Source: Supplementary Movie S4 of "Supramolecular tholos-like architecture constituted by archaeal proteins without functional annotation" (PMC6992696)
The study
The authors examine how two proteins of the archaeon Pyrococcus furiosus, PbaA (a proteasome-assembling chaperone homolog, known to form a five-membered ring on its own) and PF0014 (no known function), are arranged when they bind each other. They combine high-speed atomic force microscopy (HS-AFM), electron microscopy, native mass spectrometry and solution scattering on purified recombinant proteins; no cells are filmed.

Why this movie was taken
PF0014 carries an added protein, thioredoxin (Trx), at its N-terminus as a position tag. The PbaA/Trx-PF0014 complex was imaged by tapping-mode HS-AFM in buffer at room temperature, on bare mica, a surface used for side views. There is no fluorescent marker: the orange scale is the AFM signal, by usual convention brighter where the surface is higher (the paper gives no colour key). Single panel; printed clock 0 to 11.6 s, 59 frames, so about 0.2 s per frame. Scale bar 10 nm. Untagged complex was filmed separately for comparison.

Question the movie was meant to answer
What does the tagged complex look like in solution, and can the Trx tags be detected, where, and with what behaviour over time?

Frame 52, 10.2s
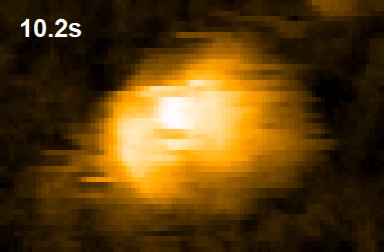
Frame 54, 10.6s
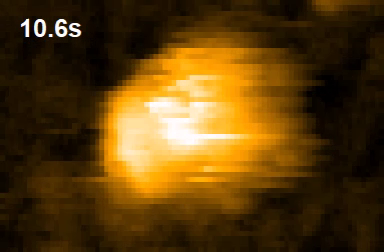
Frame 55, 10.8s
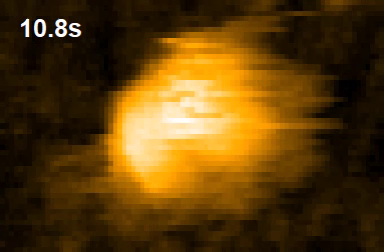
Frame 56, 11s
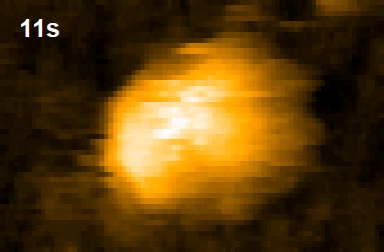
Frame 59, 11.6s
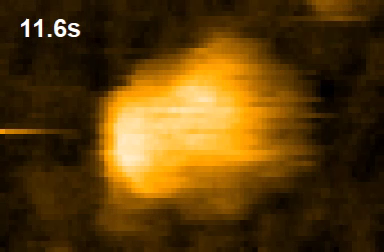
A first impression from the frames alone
The arch-like core becomes a body with a waist between two parts. Seen: in earlier quiet frames (such as 1.4, 5.2, 9.6 s) the two parts are joined by high material on one side, with a notch on the other. From 10.2 s the joined end lowers, and by 11.2-11.6 s the saddle is low and the outline is also drawn in opposite the notch, while the free end stays high. Inference: the arch may not be the bare core. It could be a two-ended body with extra material, perhaps docked Trx or a PF0014 segment, parked on one side, which moved or left. Tilting of half the complex or tip damage would look similar.

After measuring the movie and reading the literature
Material on one side of complex moves off
In the last second of one film of one molecule, high material that had bridged one side of a two-lobed protein complex for ten seconds drops away and leaves a more symmetric waisted shape, perhaps because flexible position tags moved off that side, although damage by the scanning tip is not excluded.

Not testable here: whether the moving material is Trx, whether the shape comes back, and whether force caused it. There is one tagged molecule, one event and three frames of the end state.

The complex is a dumbbell: two PbaA rings joined by PF0014 columns, with Trx tags outside the shaft. In this movie two high lobes are joined along one flank, with a notch on the other. The first reader said this arch gives way to a waisted body. That is real. The bridge signal stays within 522-653 for fifty frames, begins to fall at frame 53 (10.4 s) and ends at 420-424, below all fifty earlier values, while the free lobe and notch do not change. A joint arch signature is present in 19 of 22 quiet frames and 0 of 3 end frames, and survives moving the lobe points and using another colour channel, though it is milder with automatic lobe picking.

Several results limit this. The on-axis saddle and the width at half height do not change. The right lobe and a faint side lobe fall at the same time, and the volume proxy drops about 9%. The arch signature is absent in 19 of the first fifty frames, many of them with the mobile bright feature present.

Controls: the signature is in 0 of 12 S1 frames and 0 of 198 usable S5 molecule-frames, though 5 of the 198 are lopsided with a low bridge, and S5 also lacks the PbaA C-termini. In a coarse ball model an untagged body gives it in 0 of 540 settings, while tag-sized balls at about 30-50 degrees from the top can give it, and at other angles do not. A planar tilt fitted to the images left most of the bridge loss.

I therefore favour, at about even odds, material parked on the shaft flank, most simply Trx, that moved away. A bright mobile feature sits in the saddle in frames 52-56 as the bridge falls, but the two did not trade height earlier. Tip damage is the main rival: the loss is wide, and scanning can strip bound proteins. Roll of a tagged body is also open.

The paper already says, from this movie and S1, that a smaller lobe moves around the shaft and is Trx. It does not describe the one-sided arch or its loss, and none of the figures opened shows a frame of S4. Tethered lobes with preferred positions are known from UGGT. What is left is a modest detail of a known behaviour.

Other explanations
1. Tip-induced damage or removal of part of the complex (a PF0014 column or part of one PbaA ring), about 0.27. For: right lobe, bridge and faint side lobe all fall together during bright, streaky frames, with volume loss; HS-AFM can strip strongly bound protein under gentle scanning (PMC7496922). Against: free lobe, notch and lower skirts unchanged; still two-lobed. Not excluded; force was not varied.
2. Tilt or roll, about 0.15. For: right lobe falls while left rises slightly; lobe spacing changes. Against: shift + in-plane rotation + planar tilt + gain lowers early-to-late rms only from 46.6 to 34.8 and leaves a bridge residual of +87; an untagged modelled body gives the arch in 0 of 540 settings. Roll of a body with a docked tag from about 40 to 60 degrees or more would remove the arch and is not excluded; an earlier, less reliable model scan with free lobe picking did let untagged bodies look lopsided (asymmetry up to 0.52).
3. Tip change or display scaling, about 0.05. Against: only some regions change.
4. The arch is the bare core shape, about 0.03. Against: 0 of 12 in S1, 0 of 198 in S5; untagged EM. For: 5 of 198 S5 molecule-frames are lopsided, though with a low bridge.

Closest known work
PMC6992696 (opened, source): same complex and movie; a mobile lobe at the shaft attributed to Trx. Left as new: a long-lived one-sided position and its loss at the end.
PMC5610325 (opened; UGGT) is the nearest other paper: HS-AFM of a smaller lobe moving around a larger one on a flexible linker, with preferred positions, and a tip-disrupted lobe that recovered. Same kind of tethered-lobe motion; natural domain, many particles, not a tag.
PMC5684232 (opened; proteasome alpha7/alpha6): dwell and release of a small protein on a ring with height traces; untethered partner; complete ring dissociation blamed on the tip.
PMC7496922 (opened): HS-AFM tip removes streptavidin from biotin; supports the damage rival.
PMC5681550 (not opened; abstract only): fluctuating Cas9 HNH domain.

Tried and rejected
Drift and whole-frame shift. Convexity of the outline as a waist measure: right direction but noisy, earlier frames overlap. Width ratio at half lobe height: no change. Bridge and saddle trading height before frame 52: no, weak positive correlation. First ball-model scan with free lobe picking was dominated by peak-picking errors and let untagged bodies look asymmetric; replaced by a fixed-axis version, whose ball sizes are guesses from EM dimensions and whose comparison with uncalibrated colour is qualitative. My first S5 count of 3 lopsided frames used a stricter 2.5 nm offset; at the 2 nm used elsewhere it is 5 of 198.

